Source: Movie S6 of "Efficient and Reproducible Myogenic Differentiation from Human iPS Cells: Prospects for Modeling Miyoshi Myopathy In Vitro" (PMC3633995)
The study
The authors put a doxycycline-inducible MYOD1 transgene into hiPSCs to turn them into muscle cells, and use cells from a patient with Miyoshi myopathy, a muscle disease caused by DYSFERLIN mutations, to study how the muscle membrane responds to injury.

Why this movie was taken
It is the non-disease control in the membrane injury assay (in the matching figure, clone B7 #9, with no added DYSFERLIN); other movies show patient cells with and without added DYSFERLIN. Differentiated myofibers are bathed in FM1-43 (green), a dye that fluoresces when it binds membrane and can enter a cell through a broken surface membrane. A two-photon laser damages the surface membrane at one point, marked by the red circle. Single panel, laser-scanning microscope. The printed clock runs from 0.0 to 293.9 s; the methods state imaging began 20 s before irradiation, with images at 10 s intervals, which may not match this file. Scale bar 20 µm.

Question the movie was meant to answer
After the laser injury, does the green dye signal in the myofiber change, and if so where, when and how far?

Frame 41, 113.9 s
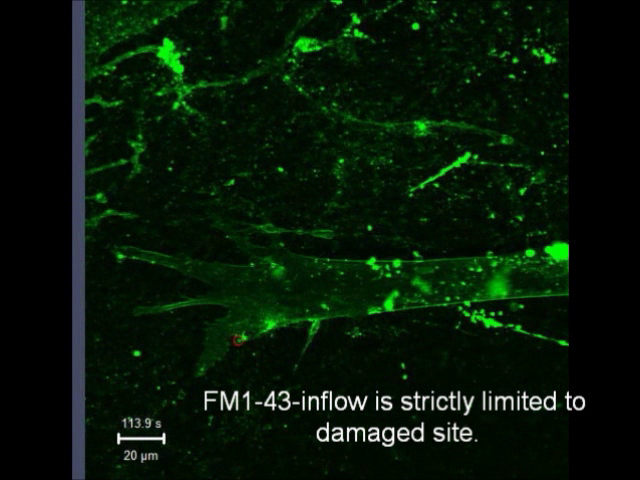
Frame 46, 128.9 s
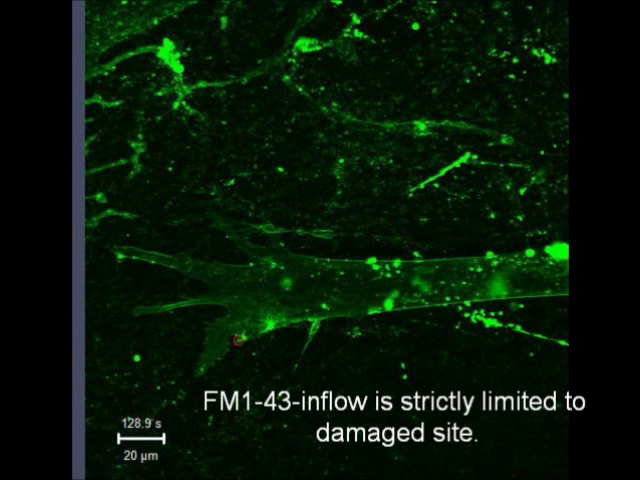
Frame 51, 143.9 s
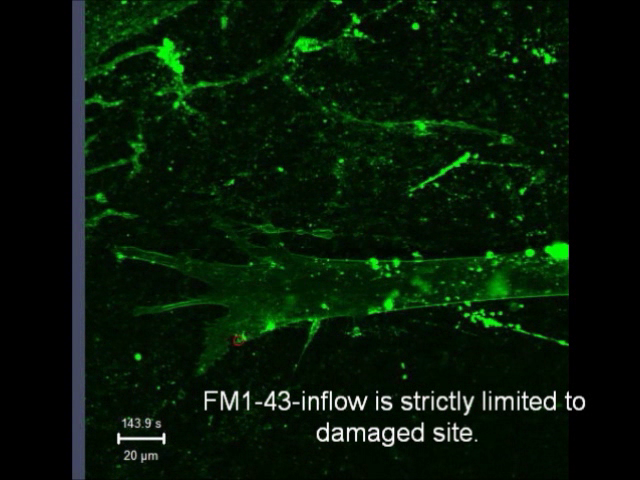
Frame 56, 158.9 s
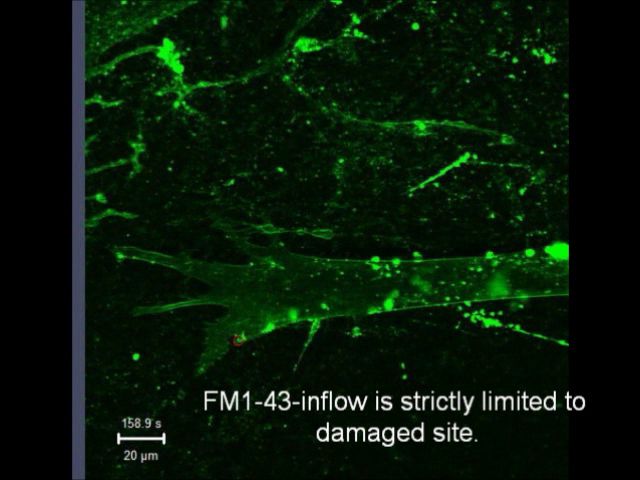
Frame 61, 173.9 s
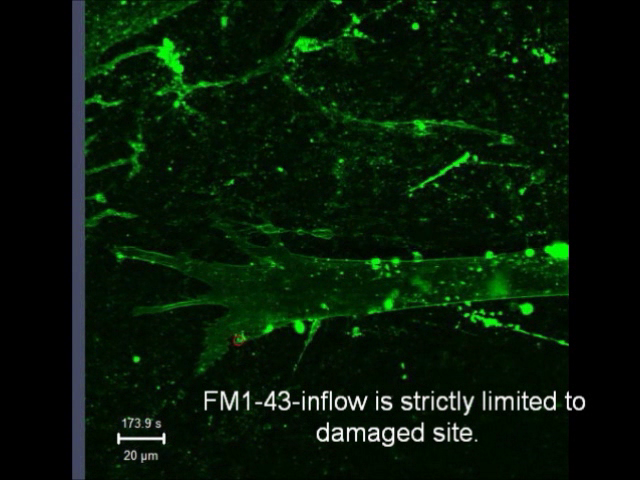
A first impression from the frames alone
Thin processes of cells the laser did not hit remodel into strings of hollow, membrane-outlined beads. Seen: strands that start as faint lines with occasional dots gradually gain swellings. By about 188.9-233.9 s these are rings with dark centres joined by thin necks, and they persist to 293.9 s. Parts of the far strand lie more than 100 µm from the wound. Established: thin tubular cell processes bead when membrane tension, osmotic balance or cytoskeletal support changes. Dark lumens mean FM1-43 outlines the surface and does not flood the inside, so these membranes seem to stay dye-tight while changing shape. Inference: dye, two-photon or scan light, osmotic drift or a signal from the wound could drive it. The background describes only the wounded fiber, so this is a field-wide membrane response that the assay does not score. A slow focus change could exaggerate it, but new necks and rings are harder to get from focus alone.

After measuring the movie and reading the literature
Thin arms near wounded muscle become bead strings
In one control muscle-injury movie, thin cell arms away from the laser spot came to look like strings of small membrane-outlined beads over two to five minutes, but the two other injury movies showed no such change in unhit neighbours, and the cause is untested.

What could not be tested comes first. There is one pre-laser image, no z-stack, no unwounded dish and no reporter, so no cause is shown, and the effect is seen in one of three injury movies.

What is seen holds up in the main. Thin arms lie around the wounded control fiber. The far strand, 98-124 µm from the wound, is a faint line until about 100 s, then swells and by 219-249 s shows rings joined by thin necks. Summed dye at its final bead sites rises about 2.5-fold and at its necks about 1.2-fold; 5 of 7 sites gain at least 2.4-fold. The strand beside the fiber also sharpens into rings and a teardrop, but it was already swollen at 0 s, before the laser, and widens little. Left-edge arms brighten and some fill, so hollow, dye-tight beads are not the rule. Over three strands 10 of 14 sites gain more than twofold, chosen on the last frames.

Some measurements go the other way. In the upper-left strand necks brighten as much as beads, and the variation of dye along the strand does not rise in two of three strands. The substrate carpet dims here but not in the other two movies, so bleaching alone is a poor account and a small focus shift is likely enough to count. Against focus as the whole story, 52 puncta keep their width, lateral drift is at most 0.6 px, and outlines are redrawn at different times along one strand.

For cause, a signal spreading from the wound should act later farther away. It does not. A slow stress from scanning, dye or bath fits better, but two movies made with the same assay show no beading neighbours, and in this movie the fiber's right arm and body do not brighten. Cells already failing also remain possible, and the near strand may belong to the wounded fiber. In S4 the wounded fiber's own arm beads within 9-39 s and retracts, so such beading is visible when it occurs.

The passages read do not mention neighbours. Fig. 6e stops at 20 s and 6f scores the damaged fiber.

Beading of thin cell tubes is well known. The nearest paper opened, PMC11900186, makes micron bulges on retraction fibers with dilute medium. What remains new is only the setting. It serves as a caution that cells around the wound may not be still, to be settled by scanning an unwounded dish in FM1-43 with z-stacks.

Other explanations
1) Slow focus creep as the main cause: about 20%, likelier as a contributor. For: raised structures brighten while the substrate carpet dims (26.1 to 20.5); the carpet did NOT dim in S4 (25.5 to 31.7) or S5 (25.4 to 28.8), which counts against my bleaching explanation of that dimming; upper-left necks brighten as much as peaks; far-strand CV flat. Against: puncta widths are unchanged; far and near necks stay near constant while peaks gain 2.5-2.9x; rings appear at different times along one strand and the near teardrop is redrawn.
2) Signal from the wound to neighbours (ATP, calcium): about 20%. For: it follows the wound, and known calcium waves reach this far (PMC13738708 abstract, about 197 µm). Against: no later onset with distance; swelling already present at 0 s on the near strand; 0 of 2 other wounded dishes.
3) Cells already failing or retracting: about 15%. For: some left-edge knobs fill with dye; swelling at 0 s. Against: many sites change within about 3 min; published apoptotic bead strings come after ~90 min.
4) Lateral drift or a global display change: rejected (drift at most 0.6 px; debris falls as strands rise).

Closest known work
Nearest opened, PMC11900186 (passages): hypotonic medium makes micron bulges on retraction fibers of L929 cells within tens of seconds, over 80% at three-way junctions, gone after 3-5 min. Same: thin smooth processes gain micron swellings. Differs: known osmotic trigger, other cells, faster and reversible. Left as new here: only the setting (a human muscle FM1-43 wound assay), in one movie, with no cause shown.
PMC4490561 (opened, passages): apoptotic monocytes put out new beads-on-a-string protrusions after ~90 min blebbing.
PMC5769656 (opened, passages): wounding MDCK cells raises cAMP and calcium in neighbours and speeds resealing; no shape change in the passages read.
PMC13738708 (opened, abstract text only): laser-injury calcium wave to about 197 µm in endothelium.
Search abstracts only: PMC9950420 (membrane tension and local swelling of retraction fibers), PMC11853634 (phototoxic pearl-necklace mitochondria), PMC1779769 (FM1-43 permeates mechanosensitive channels). From memory, not tested here: pearling after actin disruption and osmotic axon beading are classic.

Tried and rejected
Wave from the wound: onset does not get later with distance. Global gain change: debris falls as strands rise. Bleaching as the sole reason for the dimming carpet: not supported, since S4 and S5 carpets do not dim. CV of dye along the strand as a beading index: did not support beading in 2 of 3 strands; fixed bright clumps probably dominate it (inference). Transverse width before rings form: unreliable on a faint line over carpet; in rim profiles bead 4 and bead 5 already show two maxima at 9 s, so 'one peak becomes two' holds clearly only for beads 1 to 3. Drifting dye-bright blobs contaminate near-strand totals at 24-54 s and the fiber-body region. 'All lumens stay dark' was not upheld at the left edge.

